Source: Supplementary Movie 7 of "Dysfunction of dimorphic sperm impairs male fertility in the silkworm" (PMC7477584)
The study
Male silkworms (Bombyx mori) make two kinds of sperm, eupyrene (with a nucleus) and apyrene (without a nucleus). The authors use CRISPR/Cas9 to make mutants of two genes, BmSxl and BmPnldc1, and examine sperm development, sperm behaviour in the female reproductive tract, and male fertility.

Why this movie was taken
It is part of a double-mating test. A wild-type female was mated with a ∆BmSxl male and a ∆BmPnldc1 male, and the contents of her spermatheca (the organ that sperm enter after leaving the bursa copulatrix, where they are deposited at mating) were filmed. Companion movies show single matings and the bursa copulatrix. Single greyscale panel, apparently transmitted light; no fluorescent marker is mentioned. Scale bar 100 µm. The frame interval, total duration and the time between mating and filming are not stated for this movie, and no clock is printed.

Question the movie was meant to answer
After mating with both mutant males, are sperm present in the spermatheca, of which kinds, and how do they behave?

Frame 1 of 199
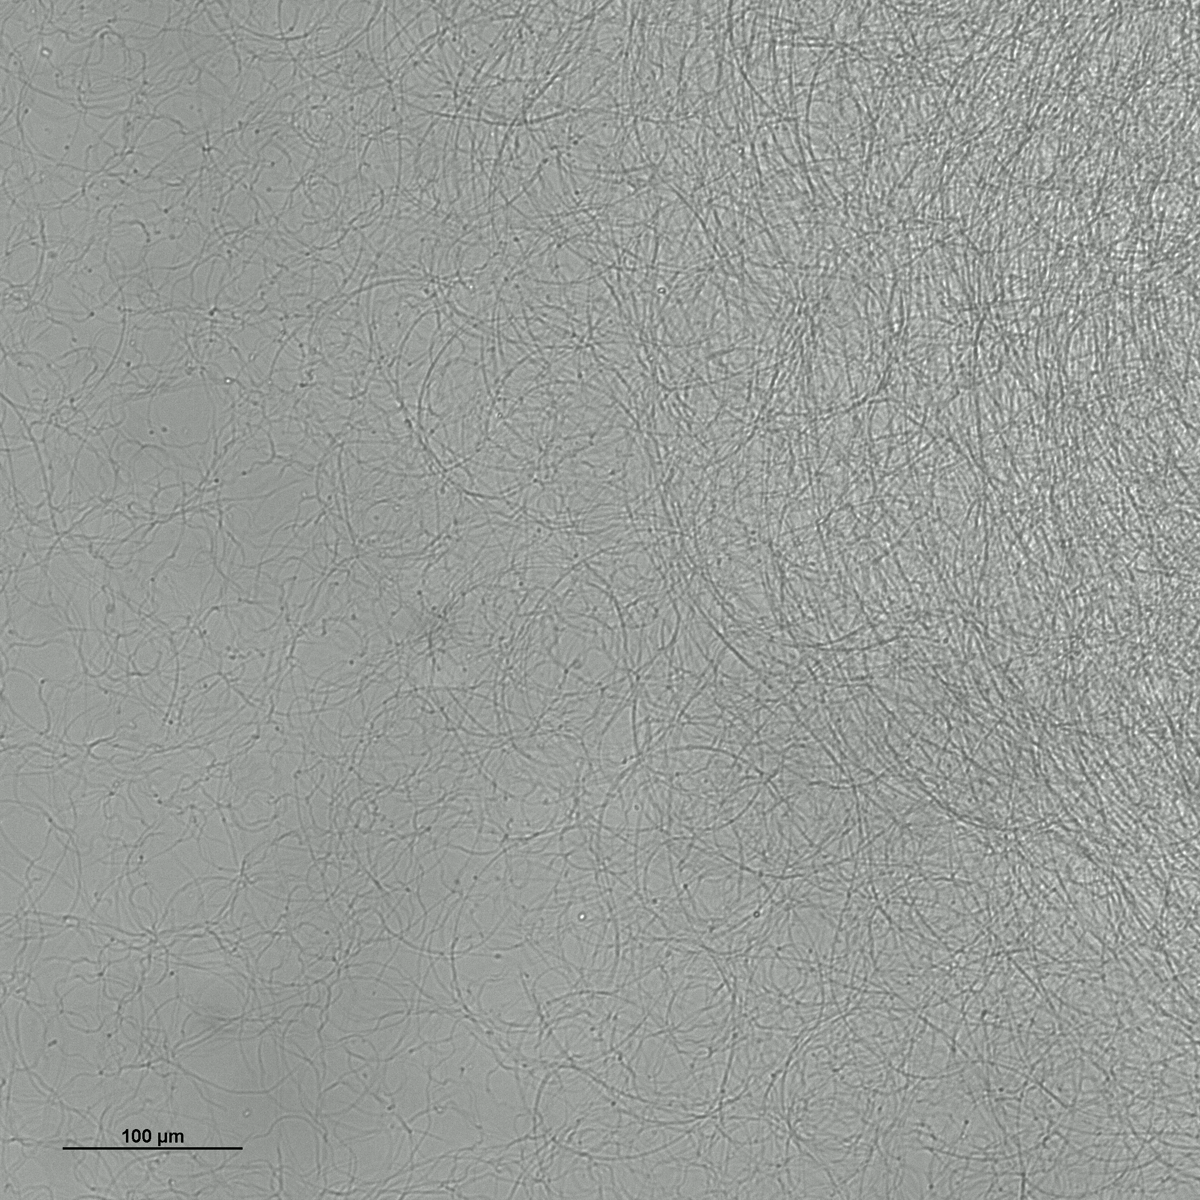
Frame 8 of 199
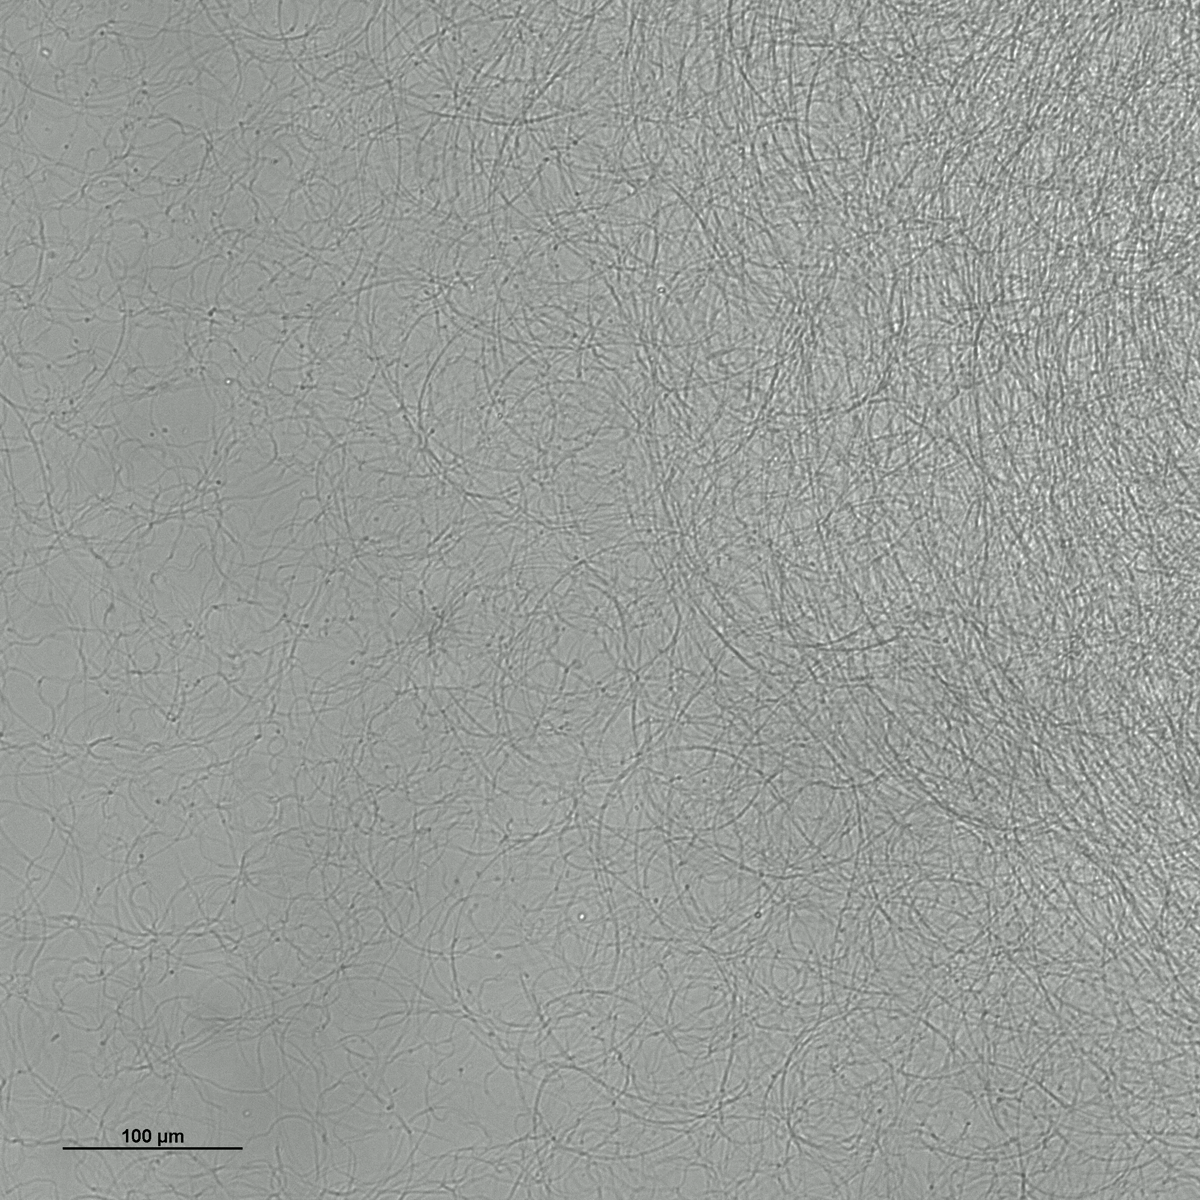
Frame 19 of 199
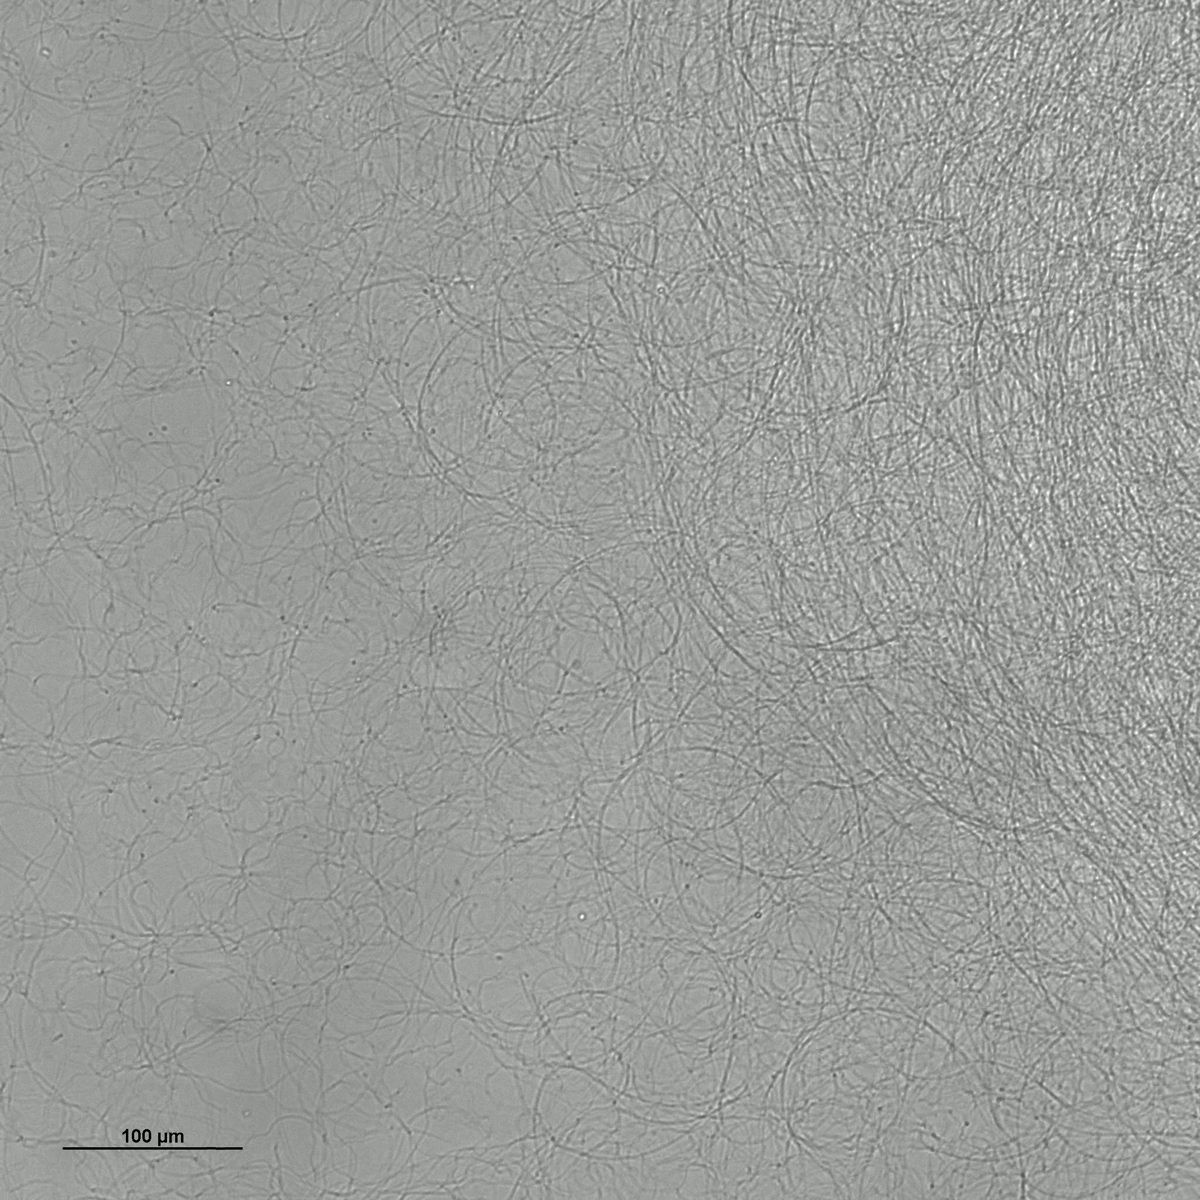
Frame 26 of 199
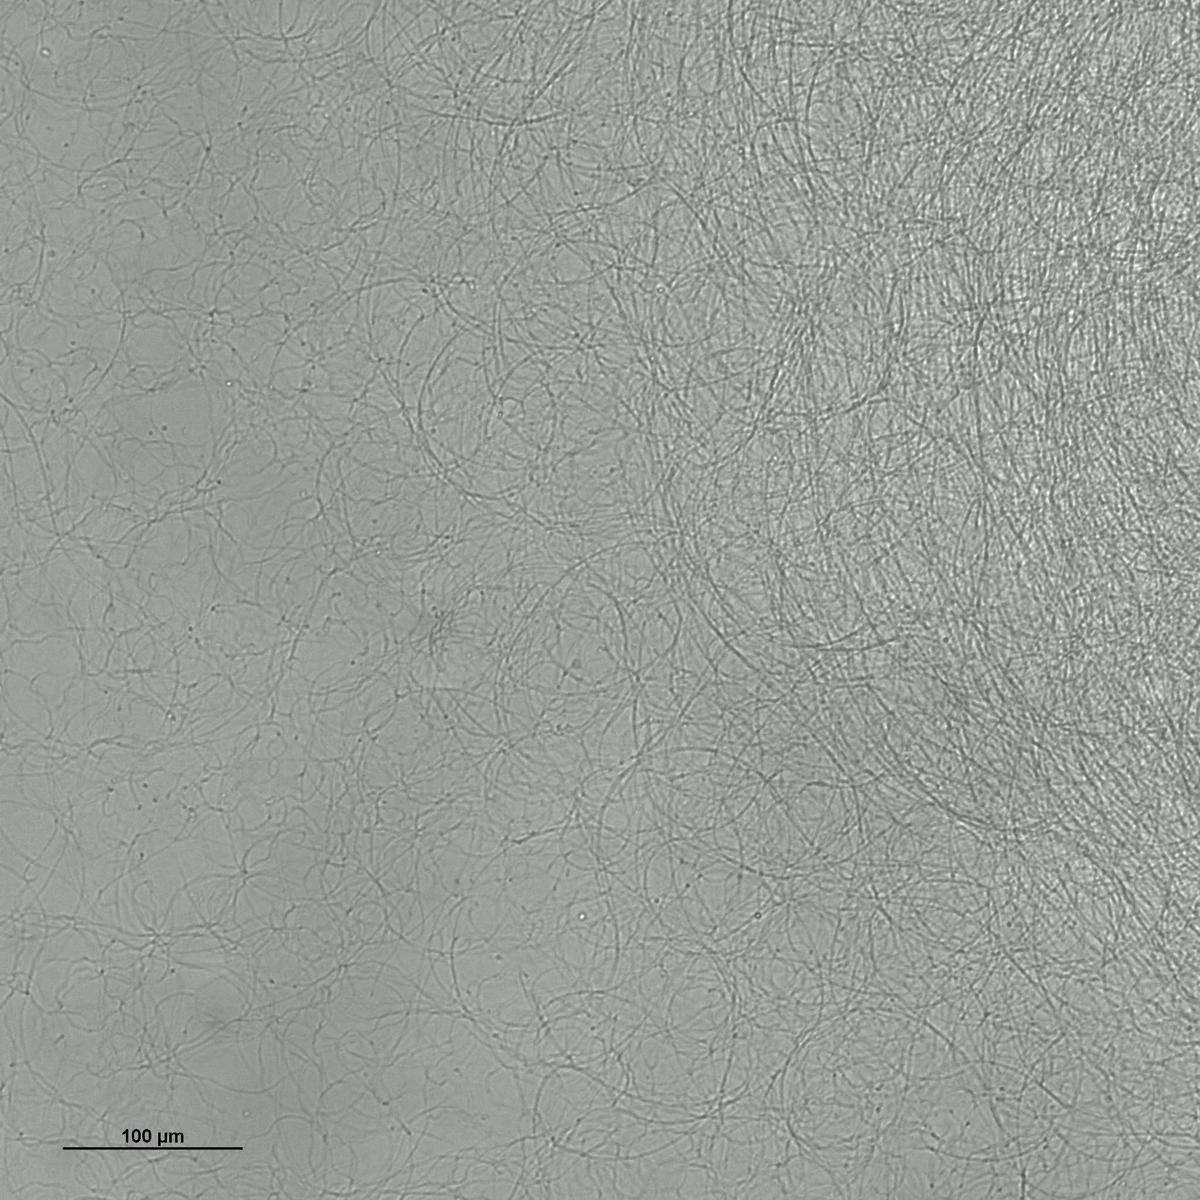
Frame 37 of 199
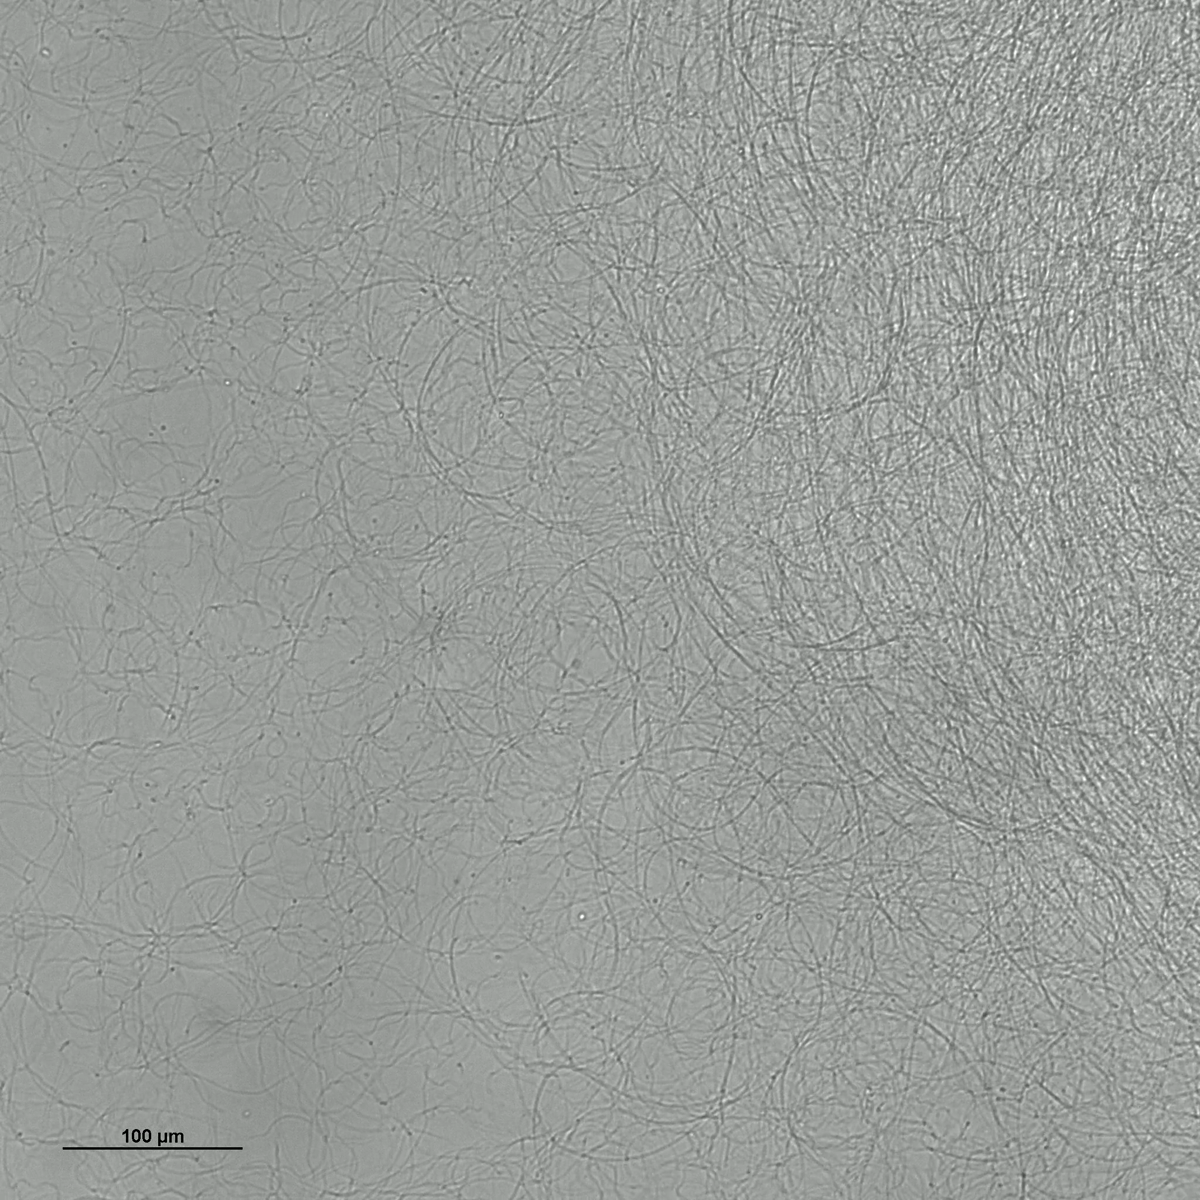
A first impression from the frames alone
Long smooth threads consistent with eupyrene sperm occur in the spermatheca after mating with both mutant males. Seen: long smooth arcs and loops lie among wavy, often dot-ended threads throughout. The earlier comparison found gently curved segments at about 32-43% here and 33-52% in wild type, but 7-18% after a ∆BmPnldc1 mating alone. Established: eupyrene sperm are the longer type in moths and need apyrene sperm to reach the spermatheca. Inference: eupyrene sperm from the ∆BmSxl male were probably helped there by apyrene sperm from the other male. Only one field per mating was compared, crowding differs, and no DNA marker is present, so type and paternity are unproven.

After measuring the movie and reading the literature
Both sperm types appear after mating two mutants
In the one filmed female mated with two males carrying different sperm defects, the sperm-storage organ holds many long smooth threads of the kind expected of fertilising sperm, as the paper itself reports.

Silkworm males make nucleated eupyrene sperm, which fertilise, and anucleate apyrene sperm, which help them reach the spermatheca. Do eupyrene sperm reach the store when one male lacks good apyrene sperm (∆BmSxl) and the other good eupyrene sperm (∆BmPnldc1)?

Two tests that would settle this, DNA staining of the threads and genotyping of offspring, cannot be run from the files. I found no genotyping in the passages read. There is one filmed field per mating.

Seen: the spermatheca after both matings holds long smooth arcs and fine kinked threads side by side, as in wild type. After ∆BmPnldc1 alone nearly all threads are kinked. At comparable thread density, gentle segments number 248/666 after double mating, 243/644 in wild type and 47/489 after ∆BmPnldc1 alone; the contrast holds in all seven density bins and at varied cut-offs. It is weakest in one crowded bin and at the strictest ridge threshold. Bursa controls agree: 324/503 in ∆BmSxl, which the authors describe as rich in motionless eupyrene sperm, and 1/71 in ∆BmPnldc1. The double-mated bursa is lower than expected at 28/87.

Two results cut against a simple reading. Long segments are commoner in wild type (67/120) than after double mating (57/135), so full restoration is not shown. Still threads are smoother than moving ones, and the ∆BmPnldc1 field has almost no still threads (2/446), partly because its right half shifts locally. Quiescent eupyrene sperm would produce this, but so could apyrene sperm that have stopped. Among moved threads alone the difference remains: 56/227 against 31/397.

The best reading is that the smooth threads are mainly eupyrene sperm from the ∆BmSxl male. The cause rests on the paper's genetics, not on the film: an empty spermatheca after ∆BmSxl alone, and fertile broods of 0/27 and 7/27 after single matings against 27/27 and 24/27 after double matings.

This is the paper's stated result. It says the spermatheca was full of both types after double copulation, cites this movie and gives the same explanation. The logic was repeated with BmPMFBP1, and a review describes rescue of Sxl-mutant matings by a triploid male. My measurement backs the authors' visual judgement in this one field and adds no new biology.

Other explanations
1. Stopped or relaxed apyrene sperm look smooth. Partly supported and not excluded: gentle share is higher among still segments (S7 110/209 against 56/227 moved; S3 121/183 against 58/244), and S5 has almost no still segments (2/446) to compare. Against: among moved segments alone S7 (56/227) and S3 (58/244) still exceed S5 (31/397). Caveats: "moved" in S5 includes local shifts of up to 5 px at +40 frames in its right half, while S7 and S3 shift by less than 1 px; overlap by chance is 0.42-0.49. About 6%.
2. Crowding or alignment smooths apyrene threads. Against: S7 exceeds S5 in all 7 density bins. Density is not physical packing. About 2%.
3. Residual eupyrene sperm from the ∆BmPnldc1 male; variation between males untested. The paper says few reach the spermatheca. About 2%.
4. Abnormal nucleated apyrene-derived sperm of the ∆BmSxl male, which resemble eupyrene bundles (Fig. 4b'). About 1%.
5. Focus, sampling or threshold artefact. Cut-offs and thresholds varied; positive and negative control movies separate. About 1%.

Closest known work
PMC7477584 (opened): the source; same finding, same explanation, same movie, qualitative only. It cites Sahara and Kawamura (ref. 19) for earlier double-copulation rescue and Sakai et al. (ref. 41) for BmSxl in eupyrene migration; originals not opened.
PMC8970482 (opened): ∆BmPMFBP1 plus ∆BmSxl double mating rescues fertility; DAPI sections show eupyrene nuclei in the spermatheca after wild-type mating and none after the mutant. Same logic, different eupyrene gene.
PMC10926456 (opened): review describing rescue of ∆Sxl matings by a triploid male with normal apyrene sperm.
PMC7708454 (abstract only): both sperm types reach the spermatheca in a butterfly.
Left as new: only a density-controlled curvature number from one field per mating; no new biology.

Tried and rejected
Curvature-limited ridge tracer: mean runs of 3-10 px, failing even on visible arcs; discarded. Long-arc template of about 80 µm: worked on sparse synthetic arcs, poorly on dense ones, and reached the 85% support level essentially nowhere in real movies, including visible arcs; discarded, not counted as a negative. Persistence of ridges at 100 frames did not separate the classes in S7 (0.91 gentle, 0.89 kinked). A stricter stillness test over 5-40 frames did: still share 0.52 gentle against 0.23 kinked in S7, 0.54 against 0.09 in S3; this fits quiescent eupyrene sperm but also rival 1. Six movies each hold 7-14 near-duplicate frames among the first 60, so no speeds are claimed.

